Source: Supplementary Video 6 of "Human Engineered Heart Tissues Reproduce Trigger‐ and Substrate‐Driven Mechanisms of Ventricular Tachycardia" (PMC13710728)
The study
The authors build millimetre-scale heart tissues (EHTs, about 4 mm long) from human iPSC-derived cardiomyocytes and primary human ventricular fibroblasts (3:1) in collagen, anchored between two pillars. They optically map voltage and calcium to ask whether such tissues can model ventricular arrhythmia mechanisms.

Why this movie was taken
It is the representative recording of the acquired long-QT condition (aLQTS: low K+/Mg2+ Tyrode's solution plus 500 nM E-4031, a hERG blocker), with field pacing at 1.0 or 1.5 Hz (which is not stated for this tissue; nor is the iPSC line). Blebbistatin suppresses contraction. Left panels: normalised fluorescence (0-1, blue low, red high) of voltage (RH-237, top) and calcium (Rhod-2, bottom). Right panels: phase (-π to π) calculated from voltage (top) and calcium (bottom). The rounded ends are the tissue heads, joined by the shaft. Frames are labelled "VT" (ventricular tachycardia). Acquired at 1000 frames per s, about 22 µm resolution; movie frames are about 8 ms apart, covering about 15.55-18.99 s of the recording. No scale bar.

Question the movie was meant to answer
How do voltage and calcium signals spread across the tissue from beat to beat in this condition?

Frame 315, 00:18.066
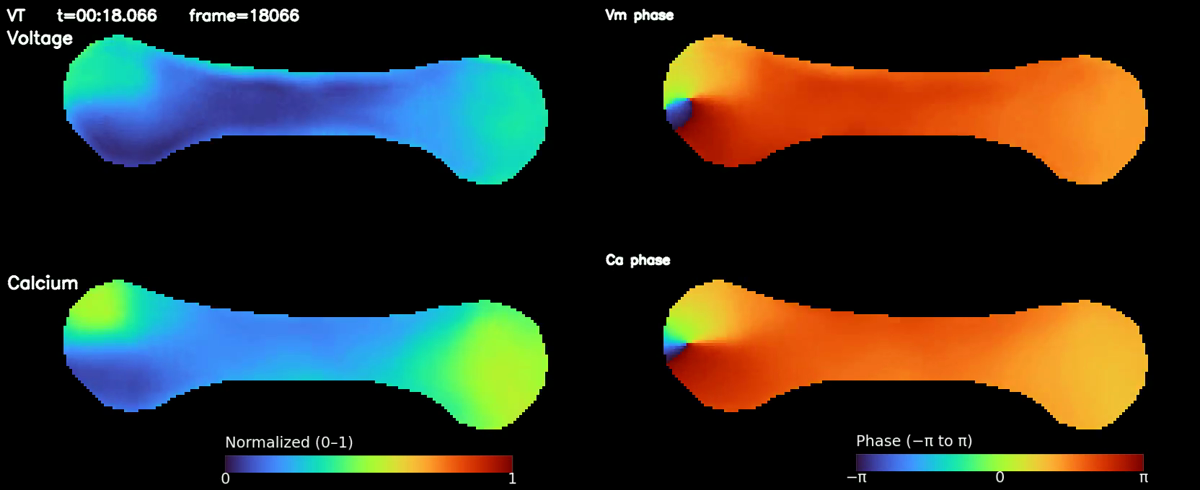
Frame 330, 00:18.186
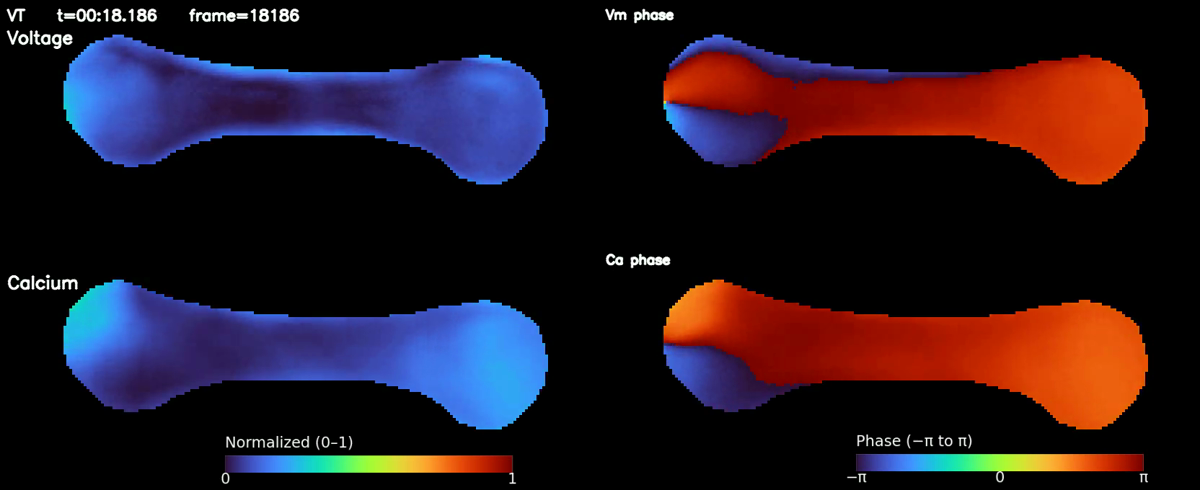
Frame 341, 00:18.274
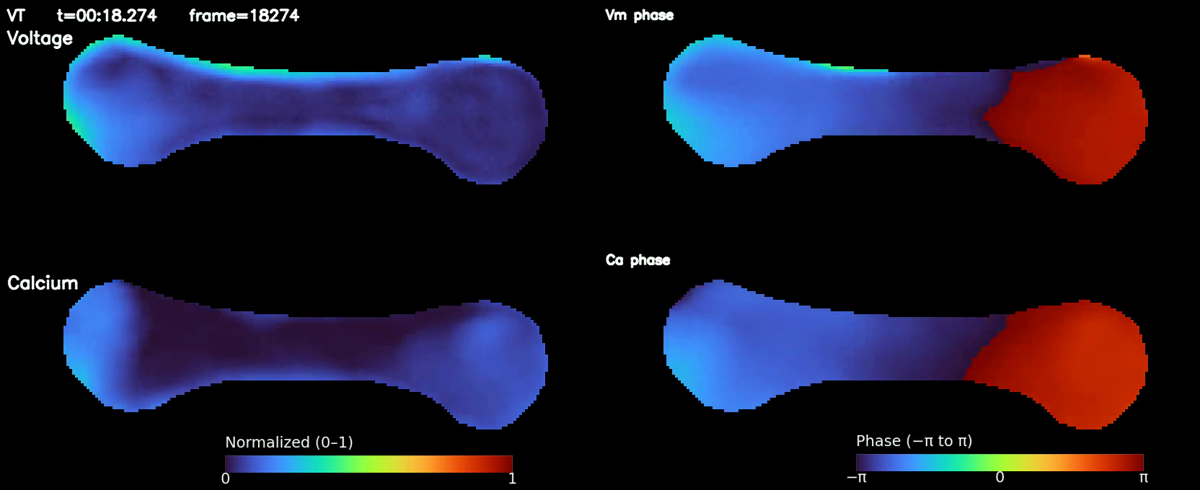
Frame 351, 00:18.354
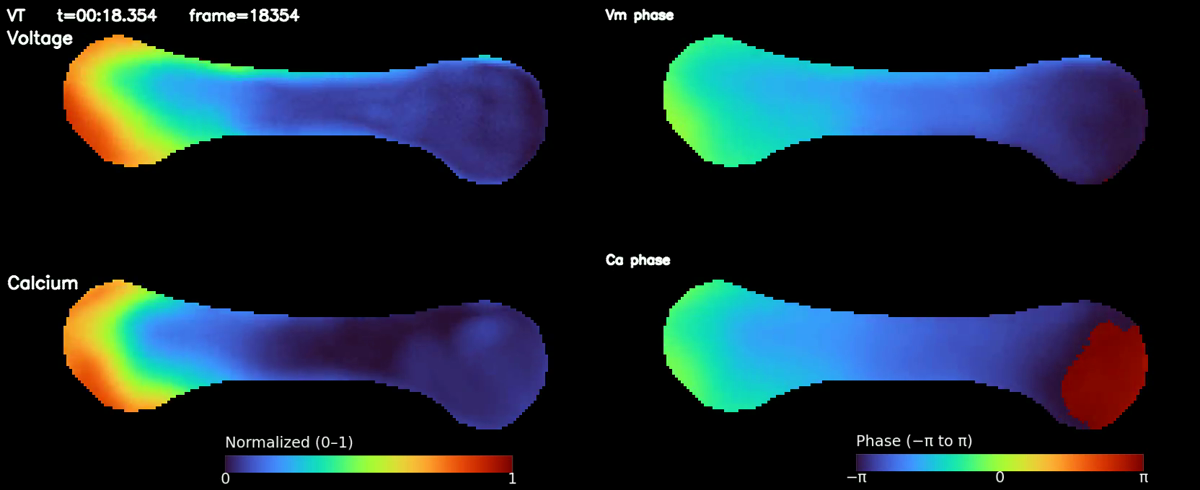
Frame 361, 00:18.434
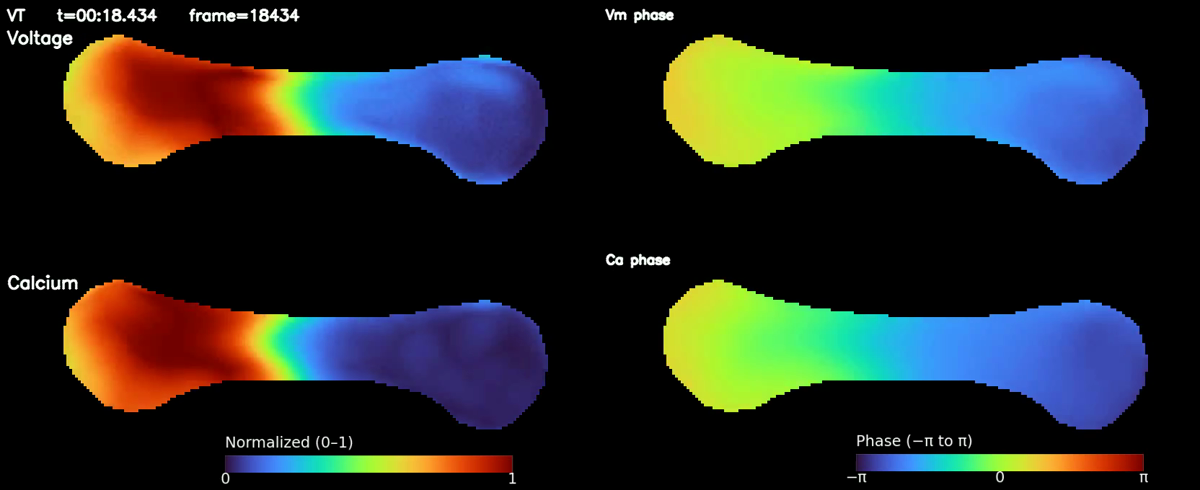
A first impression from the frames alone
A wave fades to a fraction of its size along the rim, lingers, then regrows into a full beat. Seen: after the last convergence leaves at the outer edge near 18.15 s, depolarisation slides round the outer rim, shrinking to about 0.2 of maximum voltage. It persists, rises to 0.3-0.4 at 18.27 s with calcium joining, and reaches about 0.85 at 18.35 s. The interval since this head's previous activation (about 370-400 ms) resembles the preceding reentrant cycles rather than the earlier 475-530 ms beats. Inference: the circuit may not have ended but continued as decremental, electrotonic conduction with delayed activation beyond it, as in reflection-type delays. Losing the singularity would then be a poor sign that an arrhythmia has terminated. An afterdepolarisation, automatic focus or stimulus remains possible.

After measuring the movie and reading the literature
A fading heart wave may restart itself
In one lab-grown human heart tissue, a rotating electrical wave faded to about a fifth of full size, lingered for about 100 ms at the tissue edge, and the next full beat began mainly at that spot, though a pacing pulse or a chance new focus there has not been ruled out.

The test that would settle this, raw traces with stimulus times, cannot be run on the movie, and a connectivity test for an unbroken bridge between the fading wave and the new beat did not discriminate. What follows is one event in one tissue.

In this long-QT tissue, beats normally start at the upper-left corner of the left head, sweep round its outer rim and enter the shaft. As the rate rises the wave breaks and circles the head. The question is what happens when the circling stops.

The first reader's description holds. On the third turn the wave shrinks from 0.44 of full scale at the top to 0.22 at the outer left. Its brightest point slides down the rim, stalls at the lower left at about 0.21, and the next full beat rises there from about 18.26 s. The lower left had sat near 0.18 for at least 100 ms; in 6 of 6 other beats it rested at 0.03-0.055. Blur does not explain this, because by 18.23 s the upper left had dropped to 0.10. The beat's steepest early rise is at 199 degrees. Five of six other beats, including the next, start at 101-118 degrees.

These facts favour delayed re-excitation from a decrementing front, at about 52%. Three results pull the other way. First, a small voltage rise appeared at the usual upper-left origin within about 5 ms of the lower-left take-off, as a weak pulse or a second focus might give. Second, the launch site had rested 624 ms, so it was easy to excite by any means; the short 376 ms interval applies only to the upper left. Third, in a second long-QT tissue a similar lingering patch was followed by take-off elsewhere, so the full pattern repeats in 0 of 2 other movies measured.

A field pulse remains the main rival, at about 20%. Control tissue is captured almost everywhere at once, while here the right head stayed quiet and waited for the wave. Edge signals at that moment were mixed: high at three edges in voltage, ordinary at two.

The paper describes what appears to be this episode as wavefronts that extinguished, followed by restored propagation. The text read does not mention the remnant, but Figure 4 could not be viewed. Delayed electrotonic activation and singularities missed at boundaries are both known. What is left as new is one sequence in which they may be joined. The sequence is seen; its cause is not tested.

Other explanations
1. Field stimulus, about 20%. For: pacing was on with unknown times; the launch site had the longest rest; lower-left and upper-left feet begin within about 5 ms; high-pass edge voltage at 18.255-18.285 s was at the 95th (neck top), 96th (right-head top) and 90th (right-head rim) percentile of quiescent frames. Against: 45th (upper-left rim) and 49th (shaft bottom) in voltage, and calcium 20, 36, 60, 85 and 90; edges flicker throughout. CTL capture is near-simultaneous, while here the right head (V 0.05, Ca 0.09) did not fire and waited for the wave. The left-head bottom, slightly less rested (about 520 against 570 ms at 18.26 s), fired only at 18.354 s. Weak local capture is not excluded.

2. Independent focus, automaticity or DAD, about 18%. For: local, bidirectional origin; the second small upper-left onset. Against: flat foot, not a ramp; coincidence with the stalled tip; voltage slightly leads calcium (18.259 against 18.262 s, a gap below the 8 ms frame step, so weak); 0 of 6 other beats start there.

3. EAD in upper-left tissue, about 5%. Against: monotonic decay to 0.10 with no hump.

4. Activity from the unseen face or depth, about 5%. Not testable.

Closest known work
NEAREST, PMC13710728 (source, opened): apparently the same episode, rotor said to extinguish; it does not, in the text read, link a remnant to the next beat.

PMC4217357 (opened): reviews conduction across up to 300 um of fibroblasts with clear delay (Gaudesius 2003). Same: electrotonic spread with delayed activation. Differs: structural insert, no rotor.

PMC13705599 (opened): singularity detection gives false negatives near block lines and boundaries. Same: a missing singularity need not mean rotation ended. Differs: a method, no fading and regrowth.

PMC4821233 and PMC10411729 (search listing only): electrotonic EADs and reentry in simulated ischaemic ventricle; foci versus reentry in canine torsades.

LEFT AS NEW: one recorded sequence joining a fading rotor front to the start of the next organised beat in human engineered tissue. Classical reflection and delayed electrotonic transmission are established knowledge, not checked here.

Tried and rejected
3-D connectivity between lap and new beat: not discriminating. Edge brightening as a stimulus marker: edges flicker throughout, mixed percentiles, no stimulus times recovered. First-crossing origin map at 0.4: contaminated by residual depolarisation in the 16.6 and 17.1 s beats, replaced by maximum dV/dt. Lap amplitude beyond 184 deg: my measure turned negative on the falling tail, so it is not used. 'Reflection' in the strict sense: rejected. Video 8 as a full repeat: rejected, take-off is elsewhere. Literature searches found no report of this sequence, but covered only openly licensed titles and abstracts.

